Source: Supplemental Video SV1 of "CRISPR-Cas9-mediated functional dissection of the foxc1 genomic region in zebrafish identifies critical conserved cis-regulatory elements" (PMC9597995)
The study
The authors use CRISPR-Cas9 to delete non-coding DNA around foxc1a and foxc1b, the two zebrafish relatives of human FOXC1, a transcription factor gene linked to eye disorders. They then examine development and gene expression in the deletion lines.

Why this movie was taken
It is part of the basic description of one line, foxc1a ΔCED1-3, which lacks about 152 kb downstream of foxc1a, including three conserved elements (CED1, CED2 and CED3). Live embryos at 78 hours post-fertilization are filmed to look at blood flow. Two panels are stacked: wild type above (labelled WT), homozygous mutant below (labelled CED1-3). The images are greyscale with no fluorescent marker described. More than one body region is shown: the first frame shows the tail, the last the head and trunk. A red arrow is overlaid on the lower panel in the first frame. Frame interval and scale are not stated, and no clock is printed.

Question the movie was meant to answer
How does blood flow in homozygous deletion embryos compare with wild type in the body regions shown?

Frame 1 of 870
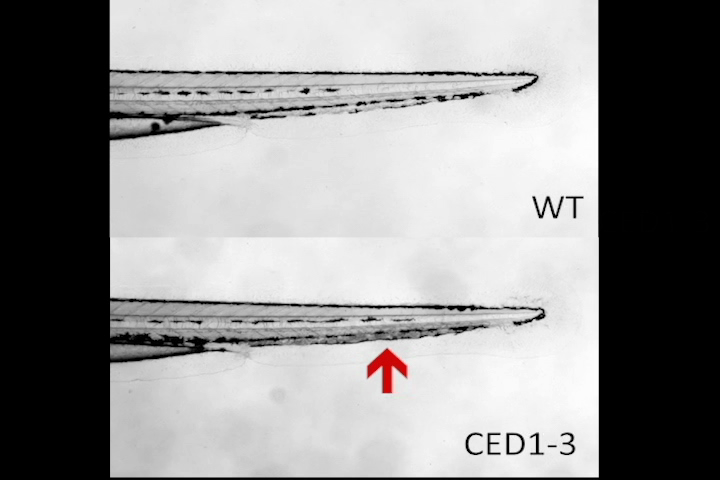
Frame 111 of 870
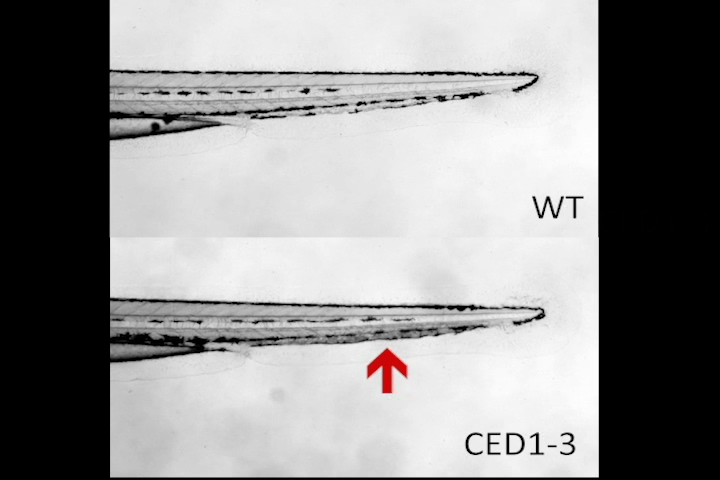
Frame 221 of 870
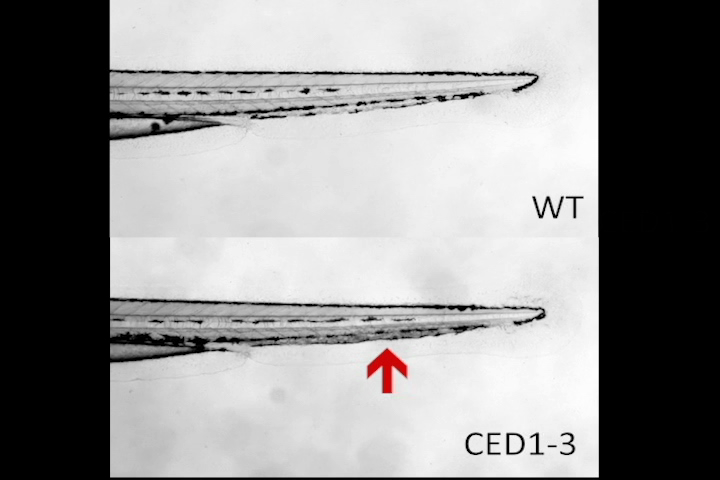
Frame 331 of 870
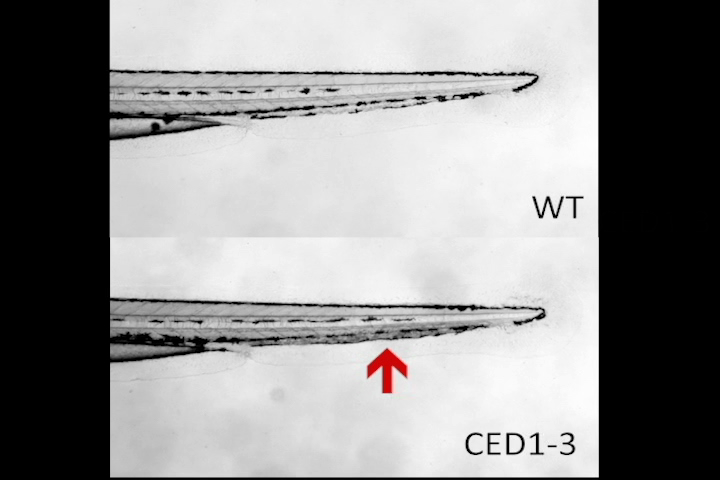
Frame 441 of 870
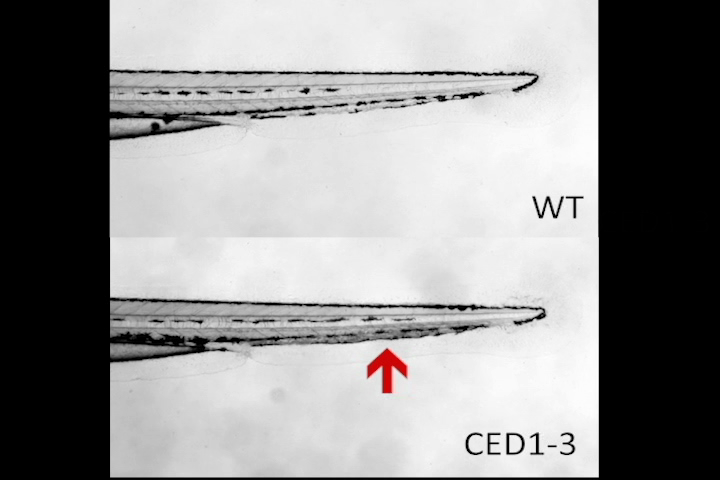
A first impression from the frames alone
Tail blood is several-fold slower in the mutant although its heart rate is nearly normal. Frames: near the tail end, mutant aortic cells advance about half a muscle segment per beat against about two in wild type. Pulses recur about every 12 frames in both tails, and the hearts beat every 11-12 (wild type) and 12-13 (mutant) frames. Inference: rhythm cannot explain the deficit, so stroke volume, vascular resistance, vessel width or blood viscosity must differ. Flow is slowed, not lost, which is milder than reported for loss of foxc1a itself and fits a partial or tissue-restricted loss of foxc1a activity. This is one pair, and the two regions were filmed one after the other.

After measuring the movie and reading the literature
Mutant tail blood slows abruptly despite near-normal heartbeat
In one zebrafish lacking DNA downstream of foxc1a, the heart beats only about 6% slower than in the one wild type filmed, yet blood near the tail end moves about five times slower, and part of that slowing happens within a short stretch of the tail artery for a reason the movie does not show.

The cause of the slowing cannot be settled from this movie, and the tests for my preferred addition, blood leaving the aorta at one point, came out inconclusive or mixed. What is solid is the motion itself, in one delta CED1-3 embryo against one wild type.

The first reader was right about what is there. The hearts beat every 11.6-11.8 (wild type) and 12.3-12.5 video frames (mutant), and tail pulses give nearly the same periods. A 6% difference cannot account for aortic speeds of 2.6 against 0.5 pixels per frame near the tail end, or venous speeds of 2.2 against 0.2. Both panels share a frame-repeat pattern, so unequal playback is unlikely.

The slowing is uneven. In the proximal tail the mutant is about twofold slower; near the tip, fivefold. Between x=354 and x=386 its aortic speed falls from 1.15 to 0.55 and stays there, a break visible in the kymograph and present in each third of the clip. Wild type shows no sustained drop, though its fits fail in a few isolated windows. The second mutant, delta CED2-3, slows gradually instead, so the step is seen in 1 of 2 mutants.

Lower cardiac output alone would not make such a break. Either blood leaves there or the vessel changes calibre. Visible width does not change at the step, and over the whole clip the streaks do not bunch up as widening would predict: 18 then 20 pixels, against 9 predicted. But in thirds this test is unstable, cell passage falls by a third where pure diversion predicts half, and no exit was resolved. I put diversion at 0.4.

The reader's interpretation is partly supported. Rhythm is excluded as main cause in this pair, and flow is slowed, not lost. The listed alternatives were untested and omitted regional diversion. The link to partial or tissue-restricted foxc1a loss fits the paper's view but is not tested here: expression images viewed are of the head. In delta CED2-3 the heart is 15-18% slower while distal aortic speed is halved. Its 'wild type' is the SV1 recording reused.

The paper already reports reduced caudal flow and its milder form in words and legends; knockouts lose flow from 72 hpf; a sluggish, cell-filled caudal plexus is known in ccm2 embryos. What is left is modest: numbers, the near-normal rate, and a local aortic step in one embryo.

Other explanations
(a) Lower stroke volume. For: proximal speed already halved; fewer pixels in the mutant heart vary strongly at the beat frequency (141 against 210; 125 in delta CED2-3), but focus and pigment differ and volume was not measured. Against: does not by itself give an abrupt local halving. As contributor 0.6, alone 0.25.
(b) Congested, incompletely remodelled caudal venous plexus raising resistance. For: dark, slow plexus; vein about tenfold slower. Against: stasis may be a consequence. As contributor 0.5.
(c) Aortic widening or change of depth at x=370. For: spacing test unstable in thirds, width measured only in projection near the resolution limit, larger width further distally (3.4 px). Against: no visible width change at the step, whole-clip spacing unchanged. 0.35 for the step.
(d) More red cells or higher viscosity. For: darker tail. Pooling is enough to explain it. 0.15 as main cause.
(e) Artefact of playback, aliasing or focus. Against: beat periods agree between tail and heart; wild-type speeds repeat in an independent encode; slow mutant streaks do not alias. 0.05 for the slowing.
(f) Condition of this embryo (anaesthesia, mounting, temperature). The paper states reduced caudal flow for homozygotes, without numbers; the step could be individual. Not excluded.

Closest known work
Nearest: PMC9597995 (source; opened): same caudal slowing in the same movies, in words. Left as new: numbers, the near-normal rate, the reuse of one wild type, and the abrupt aortic step in 1 of 2 mutants.
PMC7912076 (opened, passages): foxc1a-/- fish have blood flow until 72 hpf, then pericardial oedema in 86%, loss of flow and abnormal heart looping; more severe.
PMC8175082 (opened, passages): mosaic ccm2 embryos (about 30%) have dilated caudal venous plexus, red-cell accumulation and sluggish flow at 2 dpf; similar look, different gene, caused by intraluminal pillars not tested here.
PMC8318303 (opened, passages): the plexus normally remodels to one caudal vein by 60 hpf; relevant to failed remodelling, different gene.
PMC8472202 (opened, passages): review of foxc1/pitx2 fish mutants; nothing on aortic speed retrieved.
PMC10245139 (opened, passages): endoglin mutant fish; no caudal shunt or speed data retrieved.
PMC11632009, PMC10110397 (not opened): Alk1/Endoglin and arteriovenous malformations, leads only.

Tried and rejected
SV2 wild type as second control: same recording. Whole-window frame-difference rates: contaminated at 5-8 frames. Vertical motion as proof of an exit: first run failed with NaN, repeat inconclusive. Streak spacing as proof of diversion: supportive over the whole clip, unstable in thirds, zero-crossing version has no power. Sharp step as a feature of both mutants: rejected, delta CED2-3 is gradual. Proximal wild-type speeds: alias-prone; fits at x=150-215 in delta CED2-3 also unreliable (-1.4; 0.7). Heart pixel amplitude as stroke volume: not accepted.

